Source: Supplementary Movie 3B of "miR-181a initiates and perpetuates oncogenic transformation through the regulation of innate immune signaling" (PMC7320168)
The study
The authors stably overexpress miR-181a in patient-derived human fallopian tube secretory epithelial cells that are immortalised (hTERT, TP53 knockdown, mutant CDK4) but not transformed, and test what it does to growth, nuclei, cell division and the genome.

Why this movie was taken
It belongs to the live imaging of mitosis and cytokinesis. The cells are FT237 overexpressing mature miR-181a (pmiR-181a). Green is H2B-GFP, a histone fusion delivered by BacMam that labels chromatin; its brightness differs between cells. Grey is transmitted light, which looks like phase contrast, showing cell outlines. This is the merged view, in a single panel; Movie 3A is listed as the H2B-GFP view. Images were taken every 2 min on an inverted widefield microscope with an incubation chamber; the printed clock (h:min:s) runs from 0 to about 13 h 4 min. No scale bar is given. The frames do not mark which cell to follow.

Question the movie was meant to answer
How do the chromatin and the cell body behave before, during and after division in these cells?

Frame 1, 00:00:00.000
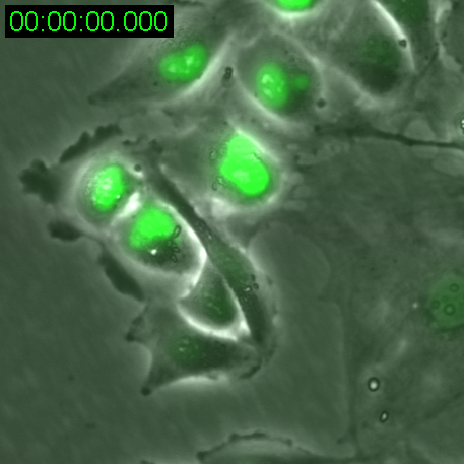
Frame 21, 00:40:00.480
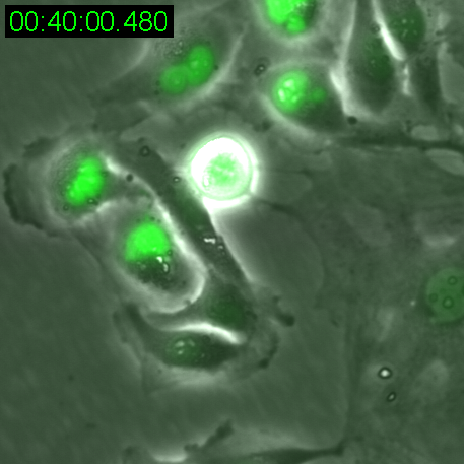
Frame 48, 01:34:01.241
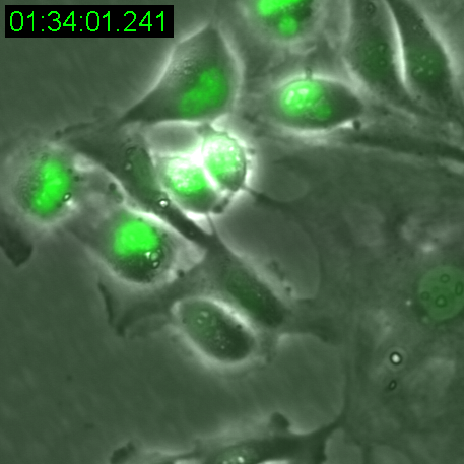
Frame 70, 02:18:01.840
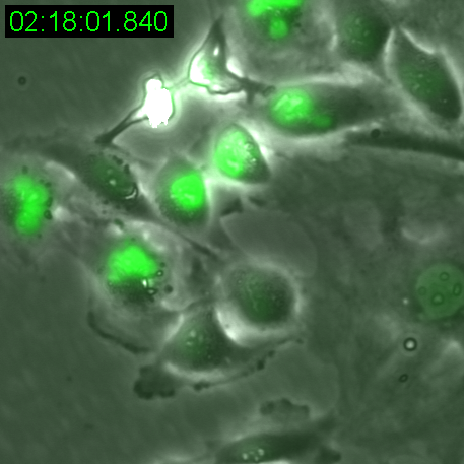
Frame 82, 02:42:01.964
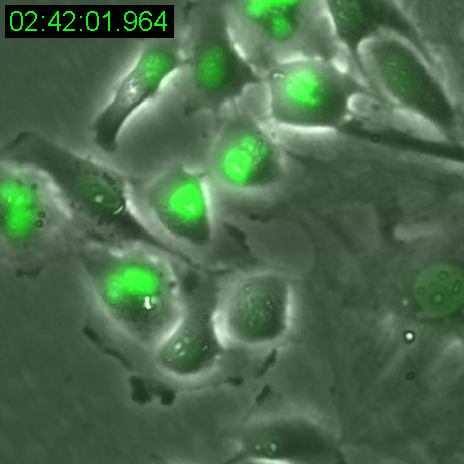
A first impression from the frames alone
Resolved bridges occur only in the cells with the brightest H2B-GFP. Seen: the pair that starts with a bridge and the mother that makes the second bridge are among the brightest nuclei in the field. The two divisions without a resolved bridge come from visibly dimmer cells. Inference: either thin strands can be detected only in bright cells, so bridges are undercounted, or a heavy H2B-GFP or BacMam load disturbs segregation. Both readings compete with a miR-181a effect, and the notes treat brightness only as uptake.

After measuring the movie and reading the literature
Do only the brightest cells show DNA bridges?
Of four scorable divisions, the two with clear DNA bridges are the two brightest; dimness does not explain the lack of a similar bridge in one of the two dimmer divisions, but in the other a faint bridge cannot be ruled out, so no general link to brightness can be drawn.

Chromatin bridges are strands of DNA joining two daughter nuclei. The first reader saw that both bridges in this miR-181a field belong to bright nuclei, and suspected that dim cells hide theirs or that the histone label causes them.

What did not come out clean comes first. In the right-hand dim division, 9 of 9 gap measurements exceed the no-bridge level, and a lobe of one daughter points at its sister. No strand is visible and haze in a short gap may explain it, but I cannot exclude a faint bridge. Bridge frequency against brightness, in control and treated cells, cannot be measured from these movies.

The ordering itself is real but small: 2 of 2 resolved bridges lie in the 2 brightest of 4 divisions, a one-in-six coincidence. Movie 3A, the same field without the saturated overlay, shows about a 2.8-fold or larger difference in chromatin signal. The left bridge parts within about 40 min of the first frame; the central one is seen from about an hour after anaphase and breaks after about 7.5 h.

Does dimness explain the other two? In the upper division, no for a bridge of this kind. The real bridges dimmed to its level and re-compressed are still detected in 17 of 17 frames. Scaled strands inserted between its late daughters are found in 24 of 24 trials at each measured strength, whereas 7 of 8 untouched frames fall below threshold and one is marginal. Early upper frames are less clear (2 of 3 above). At 0.12 of the brightness only 3 of 17 dimmed bridges survive, so bridges in most of the six faintest nuclei would be missed; none was seen dividing.

Does label load cause bridges? Untested. In 3E, a mother of ordinary brightness for its field bridges clearly, though a second strand there joins bright nuclei; in 3C the affected cell is the brighter of two; 3G shows none. The brightest mother spent longer in mitosis, but that is one cell.

I infer that a mixed population sampled four times is the best account, about 60%, with detection limit at about 22%. The paper reports about 30% bridged miR-181a cells and does not consider brightness in the passages and figure read. That histone reporters lose stretched bridges is already in print, and so is a label that creates bridges. What remains new is a detection limit for this movie, not a biological result.

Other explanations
1. Detection limit: about 22% as the account of this ordering. It is real for very dim cells: the central bridge dimmed to 0.12 passes in 2 of 12 frames and the left in 1 of 5; at 0.08 none. Six of twelve measured nuclei at frame 1 have 10-34k, so sister pairs would sit at roughly 0.06-0.2 of the bridged pairs; most would hide such a bridge, but none was seen dividing. It could also hide a weak bridge in the right division, or a more stretched strand in the upper one. Against: the upper division tests.
2. Heavy H2B-GFP or BacMam load disturbs segregation: about 8%. For: the brightest mother took roughly 46-60 min from condensation/rounding to anaphase against about 36 and 30 min (clipped, one cell); 3C's affected cell is very bright. Against: 3E's bridged cell is ordinary for its field, though absolute label load cannot be compared across movies; the dim right mother already carries a micronucleus-like body. Untested: untransduced cells.
3. Damaged cells express more BacMam transgene: about 6%. Precedent: topoisomerase II inhibitors raised BacMam expression up to 12-fold (PMC4926464). No damage is measured here.
4. DNA-free H2B at the intercellular bridge (PMC6912571): about 4%. Against: strands run nucleus to nucleus, draw nuclei into points and leave stalks; no DNA stain exists.

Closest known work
Nearest: PMC7347108 (opened): GFP-BAF reports bridges whose signal is not compromised by stretching, 'unlike fluorescent histone reporters'; bridge half-life about 10 h. Same: hours-long bridges and histone undercounting. Left as new: only a numerical detection limit for this movie (between 0.12 and 0.2 of the bridged cells' brightness), not a biological finding.
PMC10509460 (opened): a live DNA dye causes anaphase bridges in a dose-, time- and light-dependent way; adenoviral H2B-RFP cells divided normally. Same concern, different label; its control argues against H2B load.
PMC4926464 (opened): DNA damage raises BacMam expression; no bridges scored.
PMC6912571 (opened): DNA-independent H2B at the intercellular bridge.
PMC8699595, PMC8160109: reviews seen in search, not opened.

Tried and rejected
Difference-of-Gaussians detector: missed a bridge plain to the eye because of haze curvature; replaced by a Hessian ridge.
First injection test: its threshold was the maximum of the same observed frames, so the right-gap 'hits' of 8-9 of 9 could not show absence; withdrawn. It also left out frames 156 and 176, where the weakest injected strand did not change the ridge value. Its path-agreement measure is weak, since central paths often agree even at 0.08-0.12 brightness.
First haze-matched control: 54 unrelated nuclear pairs, 95% level 0.66, under which none of 17 dimmed real bridges passed at 0.38. Its high scores came from paths crossing other nuclei, and later true right sisters had slipped in. The corrected control excludes those: 259 measurements over 106 frames, 95% level 0.20, maximum 0.25.
Right-gap injections in a check (all found) are not evidence, as the uninjected gaps also exceed threshold.
Earlier claim of 'three interior neighbours' in 3E corrected to two interior nuclei plus edge nuclei. Frames 84-96 of the upper division were dropped because the clock covers a daughter. A dark band near rows 205-260 in early 3A frames is an imaging artefact.

